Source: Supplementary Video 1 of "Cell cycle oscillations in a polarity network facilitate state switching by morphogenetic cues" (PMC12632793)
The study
The authors film early C. elegans embryos, whose PAR proteins form opposing anterior (aPAR) and posterior (pPAR) membrane domains, and ask how the PAR network relates to the cell cycle, using live imaging, drugs, optogenetics and modelling.

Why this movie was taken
It tests whether the mitotic kinase CDK-1 influences the pPAR effector PAR-1. The embryo carries an analog-sensitive cdk-1 allele (cdk-1as), so the ATP analogue 1NA-PP1 can acutely inhibit CDK-1; the drug is then washed out. One greyscale panel shows a midsection confocal view of one embryo; brightness is endogenous PAR-1::GFP. In the matching figure the strain also carries mCherry::PAR-2 (not shown), and 20 µM drug is added to zygotes after pronuclear meeting. Printed labels give minutes and condition: the first frame reads 0' +1NA-PP1, the last 15' after wash out, so the printed clock appears to restart at washout. There are 26 frames; the frame interval and scale are not given.

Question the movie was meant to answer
Does the amount or distribution of PAR-1 at the membrane differ between the drug and washout periods, and if so, where and when?

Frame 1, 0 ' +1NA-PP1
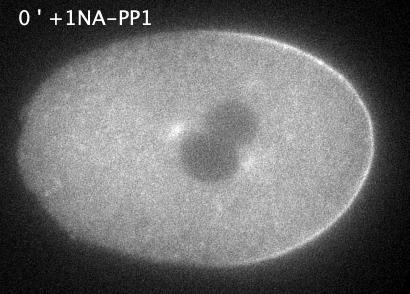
The zygote has polarised and stands at the threshold of its first mitosis, where the drug should hold it by blocking CDK-1. In the one-cell C. elegans embryo, known work shows that aPARs (PAR-3, PAR-6, PKC-3) occupy the anterior membrane and pPARs (PAR-1, PAR-2, LGL-1) the posterior. PKC-3 phosphorylates PAR-1 and displaces it from the anterior membrane, PAR-2 helps PAR-1 bind posteriorly, and PAR-1 kinase excludes PAR-3 and patterns cytoplasmic fate factors (PMC6451319). PAR-1 exchanges between membrane and cytoplasm, so its membrane level can follow changes in either binding or release.

Here PAR-1::GFP already lines the posterior cortex, fading near mid-embryo, while the anterior membrane shows no enrichment; by far the larger pool remains in the cytoplasm. The two pronuclei have met just posterior to the cell centre and still exclude PAR-1, so their envelopes are probably intact and mitotic entry has not reached breakdown. PAR-1 also concentrates at two spots flanking them, most likely the centrosomes, where PAR-1::GFP is known to gather (PMC6451319). Their axis is still tilted by about 27° from the long axis, so rotation of the pronuclear complex is probably not quite finished.

Polarity is therefore established before the inhibition period is followed. The test is whether membrane PAR-1 stays at this level without CDK-1 activity, and whether restoring the kinase by washout changes its amount or its boundary.

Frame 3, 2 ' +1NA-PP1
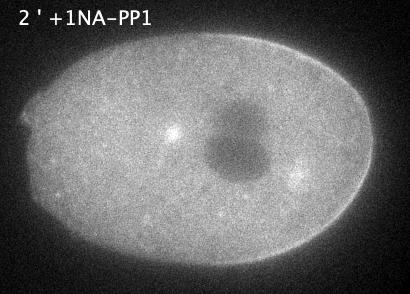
The posterior membrane is beginning to lose PAR-1 under the drug: the cortical contrast dips slightly in the first minute and by 2' roughly a third of it has gone. The cytoplasm hardly dims over the same time, so bleaching is a poor explanation, though a slight focus change could contribute. PAR-1 still covers about the same posterior territory, which suggests less PAR-1 bound within the domain rather than a retreating boundary. CDK-1 inhibition may lower its binding or speed its release; this early drop cannot say which.

The pronuclei still exclude PAR-1, consistent with a block before envelope breakdown. The centrosome axis swings close to the long axis within the first minute while the pronuclear pair turns perpendicular to it, so the pronuclear complex probably finishes its rotation despite the drug; the pair also shifts slightly posteriorly. The two centrosomes move apart, from about a fifth to over a third of the embryo's length, and now sit clear of the pronuclear outline. Microtubule pulling could have loosened them from the envelopes, or the complex may simply be tilted, since one pronucleus looks out of focus. The anterior surface has drawn in beside a small protrusion, possibly at a polar body.

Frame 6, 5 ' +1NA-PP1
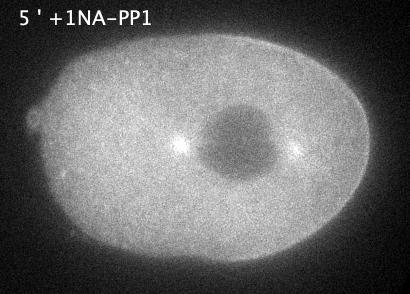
The posterior membrane keeps losing PAR-1 while CDK-1 is inhibited. The cortical signal falls further through 3' and 4', and by 5' only a thin, faint rim remains, with about 40% of its starting contrast. The rim still spans roughly the same posterior territory, with no clear new enrichment at the anterior, so the loss again looks like lower occupancy within the domain rather than a moving boundary. Cytoplasmic PAR-1 stays steady to 4', which argues against bleaching or general degradation. It brightens slightly at 5', but the embryo also narrows then, so the same PAR-1 may be packed into less space; the membrane pool is too small a share of the total for its release to be seen in the cytoplasm. Probably CDK-1 activity normally supports PAR-1 membrane binding, directly or through PAR-2 or PKC-3.

The pronuclei still exclude PAR-1, now as one rounder area, probably because they overlap or press together, so the block before breakdown holds. The centrosomes lie on the long axis, close to the nuclear surface on either side. The anterior surface has drawn in further, and mid-embryo is slightly indented, suggesting the cortex remains contractile.

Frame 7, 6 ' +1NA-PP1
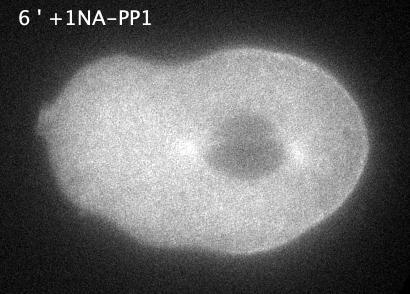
With CDK-1 inhibited, the zygote now furrows strongly and shrinks, although it shows no sign of dividing. The shallow mid-embryo indentation has been joined by a broad furrow on the opposite side, just anterior to the pronuclei, and the anterior half has narrowed. The pronuclei still exclude PAR-1, so this is not cytokinesis after chromosome segregation. The embryo's midsection also loses about 13% of its area within this minute, while the cytoplasm brightens by roughly a tenth and the pronuclear area gets smaller. That combination suggests water loss, which is possible because an embryo must be permeable for the drug to enter, and a shrinking cell could buckle. Actomyosin may act as well: the anterior cortex is normally myosin-rich, and in starfish oocytes removal of CDK1 inhibition switches on RhoA-driven contraction (PMC5636809). A pseudocleavage-like contraction remains possible too.

PAR-1 stays low on the posterior membrane as a faint rim, without clear spread onto the furrowed or anterior surface. The new shape therefore brings no visible new PAR-1 domain. Softer focus makes any further loss this minute uncertain, and could also explain the more diffuse centrosomes. Cytoplasmic PAR-1 gains more in the anterior than in the posterior, so it is not being destroyed wholesale, but the gain fits concentration by shrinkage better than release from the membrane.

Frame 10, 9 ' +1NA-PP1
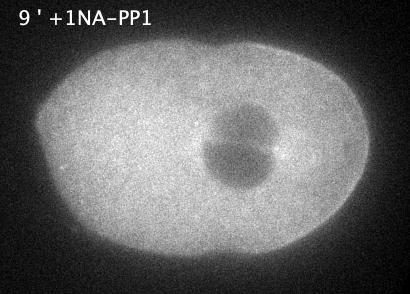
The zygote relaxes its furrow while CDK-1 stays inhibited, and membrane PAR-1 appears to have settled at a low level. The broad furrow anterior to the pronuclei shallows steadily from 7' and the anterior half partly fills out, leaving by 9' only slight opposing notches near mid-embryo. The furrow regresses without nuclear division, which rules against cytokinesis and fits a transient cortical contraction, or recovery from part of the shrinkage. The embryo is still smaller than before the furrow and its cytoplasm still brighter, so much of the volume has not returned.

The posterior membrane keeps a faint PAR-1 rim at about a third of its starting contrast, which fades near those notches, with no clear anterior enrichment. Most of the loss therefore came in the first five minutes; PAR-1 has probably reached a new balance of binding and release, with polarity weakened but not erased. The cytoplasm stays relatively brighter toward the anterior than it was at the start, so the cytoplasmic distribution of PAR-1 may also have shifted, although the altered shape could contribute.

The pronuclei now resolve as two abutting bodies that exclude PAR-1, with a thin PAR-1-containing seam between them. They have therefore been overlapping or pressed together rather than merged, and the block before envelope breakdown holds. Centrosomal PAR-1 looks weaker by 9', but the centrosomes may simply have left the focal plane.

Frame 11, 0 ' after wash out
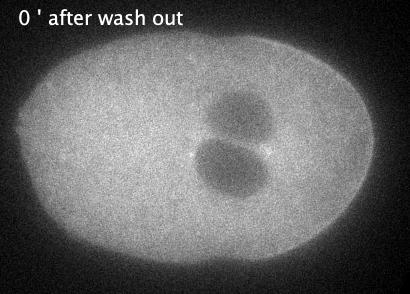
At the start of washout, the zygote shows no return of CDK-1-dependent behaviour, making this the baseline for recovery. PAR-1 remains a thin, faint posterior rim that fades near the shallow mid-embryo notches, with no clear rise in amount, shift in boundary or anterior enrichment. Any slight sharpening of the rim is within what refocusing after the medium change could produce. This fits kinase activity that has not yet returned, since the drug must first leave the embryo.

The whole embryo has swollen across the medium change. It is longer and wider, its midsection area is about 14% larger, and its cytoplasm is about a tenth dimmer, as expected if water enters a permeable embryo and dilutes PAR-1. This lower cytoplasmic brightness is therefore no sign of PAR-1 moving to the membrane.

The pronuclei still exclude PAR-1, so the block before envelope breakdown persists. They look larger and better separated, with a tilted PAR-1-containing seam; they have probably swollen with the rest of the embryo, though continued nuclear import or a new focal plane could add to it. PAR-1 spots mark centrosomes at both ends of the seam, supporting the idea that they had only drifted from focus.

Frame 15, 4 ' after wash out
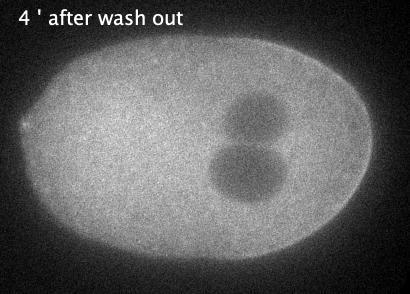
The zygote has not yet resumed mitosis, but its posterior membrane may be starting to regain PAR-1. The rim dips slightly in the first two minutes, then looks a little crisper and more continuous at 3' and 4'. The gain is small enough for focus to explain, so I would call it a possible onset. It stays within the existing posterior territory, with no broad anterior enrichment; the bright point at the anterior tip is probably linked to a polar body. A lag would be expected while the drug leaves and CDK-1 regains activity.

The pronuclei still exclude PAR-1 and keep a clear seam, so their envelopes have not broken down. The pair drifts posteriorly and its seam levels toward the long axis, probably through microtubule forces, while the centrosomes fade from view, perhaps out of focus. The mid-embryo notches smooth out by 3', completing the cortical relaxation.

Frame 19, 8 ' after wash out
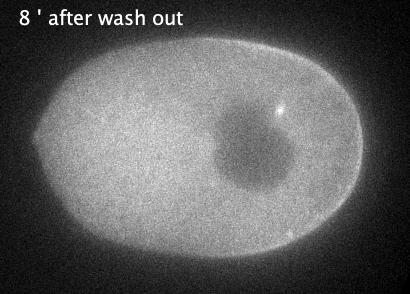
The posterior membrane is now regaining PAR-1, which makes the possible onset at 4' look real. The rim strengthens first around the posterior pole at 5' and 6', then brightens on the flanks at 7'; by 8' it is nearly continuous from one flank around the pole to the other, with about two thirds of its starting contrast. It fades toward mid-embryo, and the anterior membrane shows no comparable gain, so the existing domain is refilling rather than PAR-1 binding everywhere. This reversal, several minutes after washout, argues against bleaching or irreversible damage during the drug period. Returning CDK-1 activity probably restores net binding, while aPAR exclusion still sets where PAR-1 can bind. The embryo shortens by about 5% between 7' and 8', but the rim had already recovered most of this gain.

Recovery begins while the pronuclei still exclude PAR-1, so it does not require full envelope breakdown. Their seam fades after 6' and the pair tilts, probably through tighter apposition or overlap, though early envelope changes are possible. A centrosome reappears in the cleft between them at 7' and is compact and bright by 8'; this could reflect mitotic maturation or simply its return to focus.

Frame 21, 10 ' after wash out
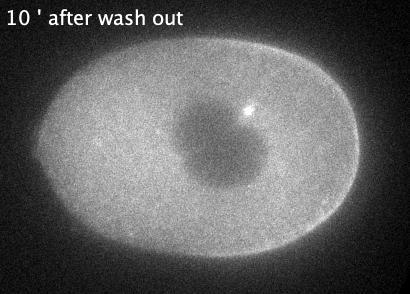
The zygote appears to be moving back toward mitotic entry as CDK-1 activity returns. The visible centrosome becomes larger and brighter at 9' and stays enlarged, with a fuzzier outline, at 10'. Its persistence favours mitotic maturation over a passing focus change, though PAR-1 marks it only indirectly and its partner is not clearly in view.

The paired pronuclei move anteriorly toward the cell centre, mostly during the first minute, reversing their earlier posterior drift. The centrosome stays in their cleft and travels with them, so the complex is probably recentring through microtubule forces. The pronuclei still exclude PAR-1 as a two-lobed body, so their envelopes have not yet broken down.

The posterior membrane keeps its recovered PAR-1. The rim is as continuous as at 8', perhaps slightly stronger on one flank, and still fades toward mid-embryo without anterior enrichment. Binding is therefore sustained within the old domain, but any further gain is too small to be sure of. In the cytoplasm, the brighter anterior seen during the arrest is fading, and by 10' the two ends are nearly equal; PAR-1 may be redistributing, though the pronuclei moving out of the posterior half could contribute.

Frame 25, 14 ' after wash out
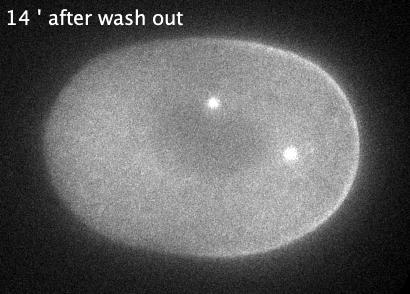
The zygote enters mitosis, showing that washout has released the CDK-1 block. The pronuclei finish centring and exclude PAR-1 through 13', then by 14' PAR-1 has filled about half of the deficit, leaving a soft, faintly darker region. The centrosomes and rim stay sharp, so defocus is unlikely; the envelopes have most likely become permeable, probably through CDK-1-driven pore disassembly. Remnant membranes or the forming spindle could exclude the rest.

The second centrosome comes into view at 12', beside the posterior end of the pronuclei, and both become compact and very bright by 13'. This strengthens the case for mitotic maturation. They move apart and their axis turns toward the embryo's long axis, probably through microtubule pulling, though tilt into focus may contribute.

The posterior membrane keeps its restored PAR-1, perhaps slightly brighter, with the same fade toward mid-embryo and no anterior enrichment. Recovery thus clearly preceded envelope permeabilisation, so mixing with nuclear contents is not needed to start it. The posterior cytoplasm near the cortex is now about 10% brighter than the anterior, which fits the weak posterior-rich PAR-1 gradient known in normal zygotes (PMC6451319).

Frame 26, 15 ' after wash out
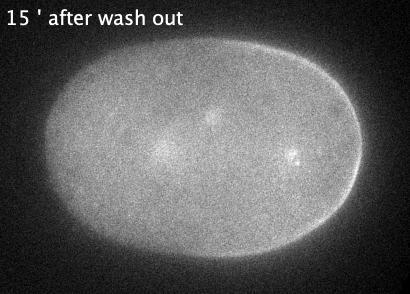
The zygote goes further into mitosis: PAR-1 now fills the last of the nuclear space, so the mixing that began at 14' is essentially complete. The compact centrosomal signals become diffuse within this minute. The posterior one becomes dimmer and irregular with a small satellite point, while two faint, diffuse patches lie farther forward, one near the earlier anterior centrosome and one more anterior. Centrosomes normally break up only in telophase, after chromosomes separate (PMC7147112), so a minute after envelope permeabilisation would be early for that. The poles have more likely moved partly out of the focal plane, which a still-sharp rim does not exclude, although PAR-1 leaving them is possible. The most anterior patch, on the long axis opposite the posterior one, could be a spindle pole newly in focus or an extra pole after the long arrest; one frame cannot tell. No cleavage furrow has formed, so division is not shown.

The posterior membrane holds a crisp, continuous PAR-1 rim, back to about 90% of its contrast at the start, still fading toward mid-embryo without anterior enrichment. Across the movie, CDK-1 inhibition was followed by a reversible fall of PAR-1 within its existing domain, with recovery clear by 6–8' after washout. This supports CDK-1 promoting net PAR-1 membrane binding, though the direct target remains unknown.

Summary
In the C. elegans zygote, PKC-3 and other aPARs keep PAR-1 off the anterior membrane, while PAR-1 exchanges between the posterior membrane and the cytoplasm. At drug 0' the zygote is already polarised, with a strong posterior PAR-1 rim and intact, touching pronuclei. Under CDK-1 inhibition, rim contrast falls within 2' and drops to about 40% by 5', then stays near a third to 9'. Cytoplasmic PAR-1 stays bright, which argues against bleaching, but the membrane pool is too small to show whether the lost PAR-1 was released or destroyed. The pronuclei keep excluding PAR-1, so mitotic entry is blocked, yet the embryo furrows and shrinks at about 6', partly relaxes by 9' and swells at washout. PAR-1 stays lowest until washout 2', possibly starts returning at 3–4', and is clearly recovering by 6–8', first around the posterior pole. A centrosome brightens from 8' and both are bright by 13'; PAR-1 enters the nuclear space at 14', and by 15' the rim has about 90% of its starting contrast. CDK-1 activity probably favours net PAR-1 binding, while polarity cues set where it binds.

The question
Yes, for amount: the posterior membrane carries less PAR-1 under the drug and regains it after washout. The fall shows between drug 0' and 5' and persists to washout 2'; the rise is clear by 6–8', sustained at 10' and strongest at 15'. The membrane territory changes little: PAR-1 fades near mid-embryo throughout, with no clear anterior enrichment, although the faint rim makes its boundary hard to place. In the cytoplasm, the balance shifts toward the anterior during the arrest and back toward the posterior by 12' after washout; embryo shape and pronuclear position may contribute. The movie answers the descriptive question clearly for this embryo, but the mechanism only partly. A companion embryo shows posterior CHIN-1 clusters thinning under the drug and returning after washout, so the effect reaches another posterior protein. In another companion embryo, with actin and microtubules also disrupted, PAR-2 stays on the posterior membrane under CDK-1 inhibition, so PAR-1 loss need not mean PAR-2 loss. One embryo here, without a PAR-1 control carrying wild-type cdk-1 or its own PAR-2 channel, cannot exclude off-target effects or show whether CDK-1 acts directly on PAR-1.

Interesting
Membrane PAR-1 recovers before the nuclear envelope becomes permeable: the rim is partly back by 8', whereas PAR-1 enters the nuclear space at 14'. PAR-1 loading may need less CDK-1 activity than envelope breakdown. I am confident of the order, but not of the threshold. Graded 1NA-PP1 doses with a CDK activity sensor and a nuclear envelope marker would test it.

The arrested zygote furrows at 6' and relaxes without dividing. CDK-1 may normally restrain RhoA-driven contractility, as in starfish oocytes (PMC5636809). But the midsection loses 13% of its area in that minute while the cytoplasm brightens, and swells again at washout, so osmotic shrinkage of a permeable embryo is a serious alternative. The furrow is certain; its cause is a guess. Imaging myosin and active RhoA in osmotically matched medium, in drug-treated cdk-1as and wild-type embryos, with ECT-2 depletion, would separate these.

At 15' three PAR-1 patches appear, and the posterior one has a satellite. The poles may have shifted out of focus, or centrosomes may be fragmenting or overduplicated after the arrest. My confidence is low, from one frame and one focal plane. Three-dimensional imaging of SAS-4, SPD-5 and tubulin would show whether these are real poles.

